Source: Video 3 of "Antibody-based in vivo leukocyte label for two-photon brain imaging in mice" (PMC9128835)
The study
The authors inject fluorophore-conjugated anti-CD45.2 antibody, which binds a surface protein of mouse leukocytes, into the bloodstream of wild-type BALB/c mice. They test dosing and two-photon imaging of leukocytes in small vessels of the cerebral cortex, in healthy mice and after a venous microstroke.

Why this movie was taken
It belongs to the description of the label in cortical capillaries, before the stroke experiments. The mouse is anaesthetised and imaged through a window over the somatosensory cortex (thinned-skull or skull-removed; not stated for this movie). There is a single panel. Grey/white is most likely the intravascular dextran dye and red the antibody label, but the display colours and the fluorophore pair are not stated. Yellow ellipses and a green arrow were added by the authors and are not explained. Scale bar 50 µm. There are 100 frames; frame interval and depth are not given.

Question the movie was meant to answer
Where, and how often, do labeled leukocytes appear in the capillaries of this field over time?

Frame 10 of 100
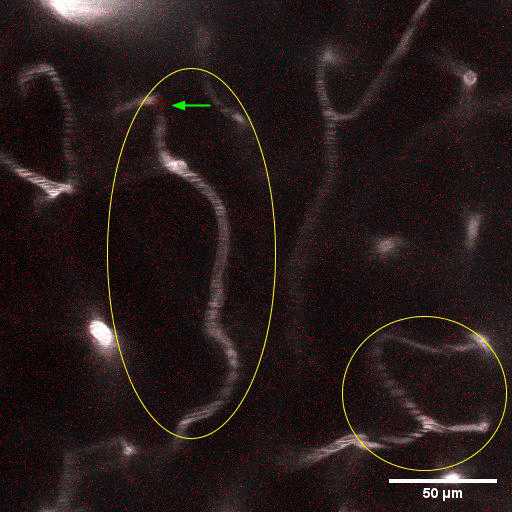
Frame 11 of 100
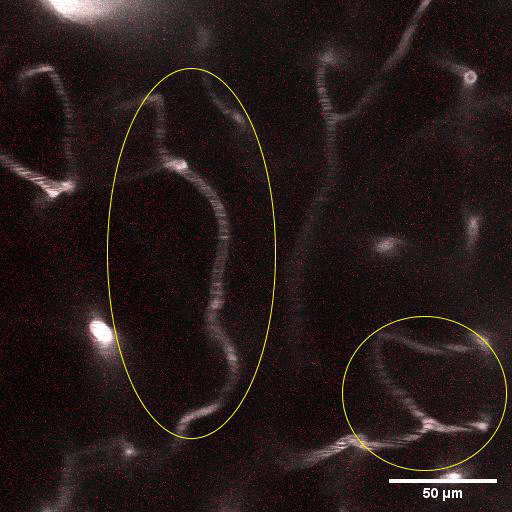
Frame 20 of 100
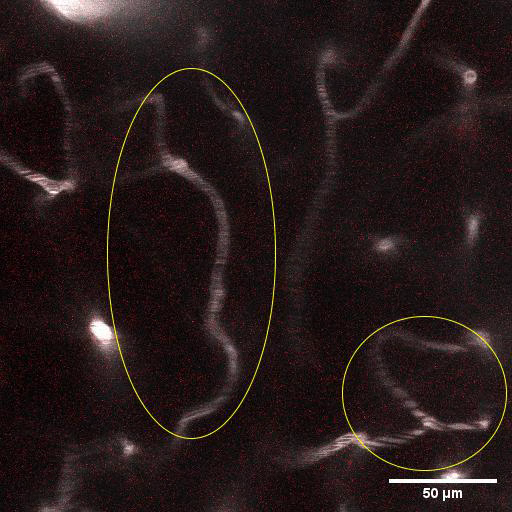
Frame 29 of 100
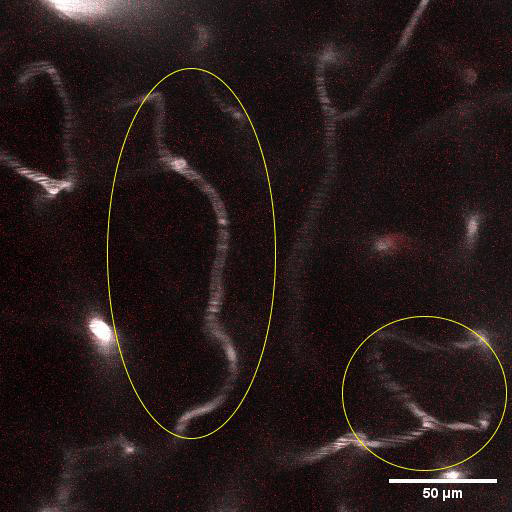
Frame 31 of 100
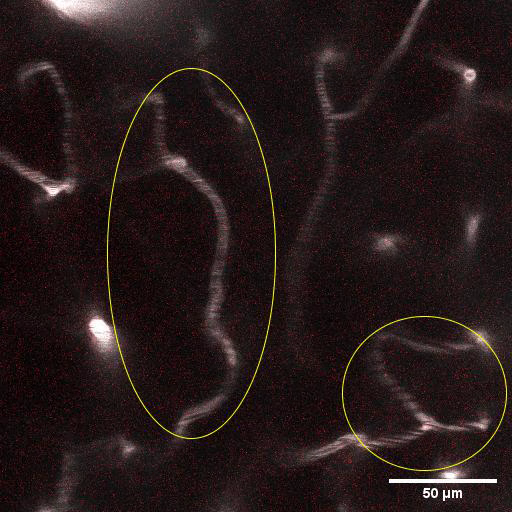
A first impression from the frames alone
A whole capillary limb loses its red-cell banding when a leukocyte sits at its end, then refills by the next frame. Seen: the roughly 30 µm upper limb brightens and its red-cell banding fades with a cell at the bend (frames 10, 58, 85) or probably out of focus beyond it (frames 6, 43). It is dimmer and banded again at frames 11, 59 and 87. Frame 68 shows the same smooth filling with only a faint antibody tint. The cleared column is several cell lengths long. Inference: it is either a plasma gap ahead of a slow leukocyte or, if flow runs toward the bend, red cells diverted into the side branch while the leukocyte raises resistance. In the second case one leukocyte briefly changes which daughter vessel receives red cells, so leukocyte traffic would modulate local oxygen supply without any plug. Small focus changes and ordinary haematocrit fluctuation may contribute.

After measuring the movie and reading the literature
White cells coincide with red-cell-poor capillary stretches
In one mouse-brain capillary branch, 8 of the 9 movie frames in which it was unusually filled with plasma dye also showed a labelled white blood cell in or just beyond it, but whether the white cell diverts red cells at the fork was not tested.

What could not be tested comes first. Whether a leukocyte diverts red cells at the fork needs red-cell flux in both daughter branches and a known flow direction. The scan direction and frame interval are not given. The one proxy available, dye in the side branch, showed no significant change (0.96, p = 0.13), and that branch is out of focus.

What is seen is solid but narrow: one limb of one capillary in one movie. The limb is normally dim and banded by red cells. In 9 of 100 frames it brightens by 17-89% while unrelated vessels stay steady. In 8 of the 9, a labelled leukocyte is in the limb or bend (5 frames) or antibody haze lies beyond it (3 frames); frame 82 is the exception. Conversely, 8 of 10 frames with antibody there are clear. Shifted or shuffled times do not reproduce this, and brightness is normal one frame either side. True loss of banding, as the first reader wrote, holds in only 2 of 9 frames (6 and 68).

Dye is excluded from cells, so the bright stretch is most simply plasma poor in red cells. Plasma gaps beside slow leukocytes are established capillary behaviour, and lower-limb cells here have theirs mainly on the junction side (11 of 13 cells, p = 0.006). This ordinary reading covers most of the evidence.

The stronger reading, diversion at the fork, has partial support. Three of four slanted segments have streak tilts suggesting flow toward the bend, if scanning is top to bottom; 5 of 7 in-focus upper-limb cells have clear plasma between cell and fork; 6 of 9 columns end near the fork, in a window chosen after looking. Against it, the fourth segment tilts the other way, frame 79 has no clear column between cell and fork (0.88), upper-limb polarity is not significant (p = 0.12), bend cells have plasma on both sides, and the parent limb is itself 4-5% brighter in clear frames. A converging junction would also end the column there. I give diversion about 0.3.

It did not repeat: movie 1 is unsuitable, movie 2 gave 1 of 9 cells with noisy dye, and 0 of 5 detections in other vessels of this movie.

The source paper reports only recurrent leukocyte flow, and Fig. 2 adds no dye analysis. The nearest opened work is leukocyte dark tails and their routing in human retina. What is left is a leukocyte-locked plasma stretch in a brain capillary, cause untested.

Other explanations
1. Conventional plasma gap of a slow leukocyte, including flow running down the limb into a converging junction where the other feeder adds red cells (about 50%). For: established physiology; bright plasma on both flanks of cells at frames 10, 58, 65, 85, 86; converging mixing would also end the column at the junction. Against: streak tilt in three segments, and lower-limb gap polarity if flow is downward.
2. Red-cell diversion at the fork (about 33%); evidence in best_explanation.
3. Low-haematocrit inflow fluctuation with leukocytes as passengers (about 13%). For: parent limb 4-5% brighter, frame 82. Against: limb rises by 32-89% in 8 of 9 frames (17% in frame 10).
4. Focus, laser or display artefact (about 2%): other vessels unchanged.
5. Antibody bleed-through into the dye channel (about 2%): in-focus upper-limb cells are dark in the dye channel (0.33-0.59), and the brightest frames 6 and 68 have little antibody inside the limb.

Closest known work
Nearest opened: PMC3935927 (targeted passages), human retinal capillaries: leukocytes and plasma gaps as bright particles, a dark tail of aggregated red cells upstream of leukocytes, and routing of tails into the faster daughter at forks. Same: leukocytes reorganise neighbouring red cells, and forks share them unequally. Differs: retina, no dye or antibody label; a daughter emptied of red cells behind a leukocyte is not described in the passages read. Left as new: antibody-identified leukocytes time-locked to plasma-rich stretches in one brain capillary limb (8 of 9 frames).
PMC6750893 (targeted passages): mouse cortex, unequal red-cell partition at capillary forks, in vivo and simulated; cites Fenton 1985 on white-cell entrance times (that paper not read). No leukocyte event in the passages read.
PMC7220926 (targeted passages): a neutrophil raises resistance in one branch and biases the next neutrophil to the other. Slow migrating cells; neutrophils, not red cells, diverted.
PMC6516827 (searched): mouse retinal single-cell flow; no matching event found in passages read.
PMC7571285, PMC5114676 (not opened; search hits): red-cell phase separation in microchannels.

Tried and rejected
Raw-residual autocorrelation for streak slope followed the vessel axis in some segments; replaced by high-passed cross-lag slopes after a failed script. Side-branch dimming as proof of diversion: not significant. Whole-field search for similar bright columns: none beyond this limb and bend except frame-1 large-vessel hits. Ring measure in movie 2: no repeat; in other vessels of movie 3: 0 of 5. Polarity flip between lower and upper limb: not supported, upper-limb p = 0.12.

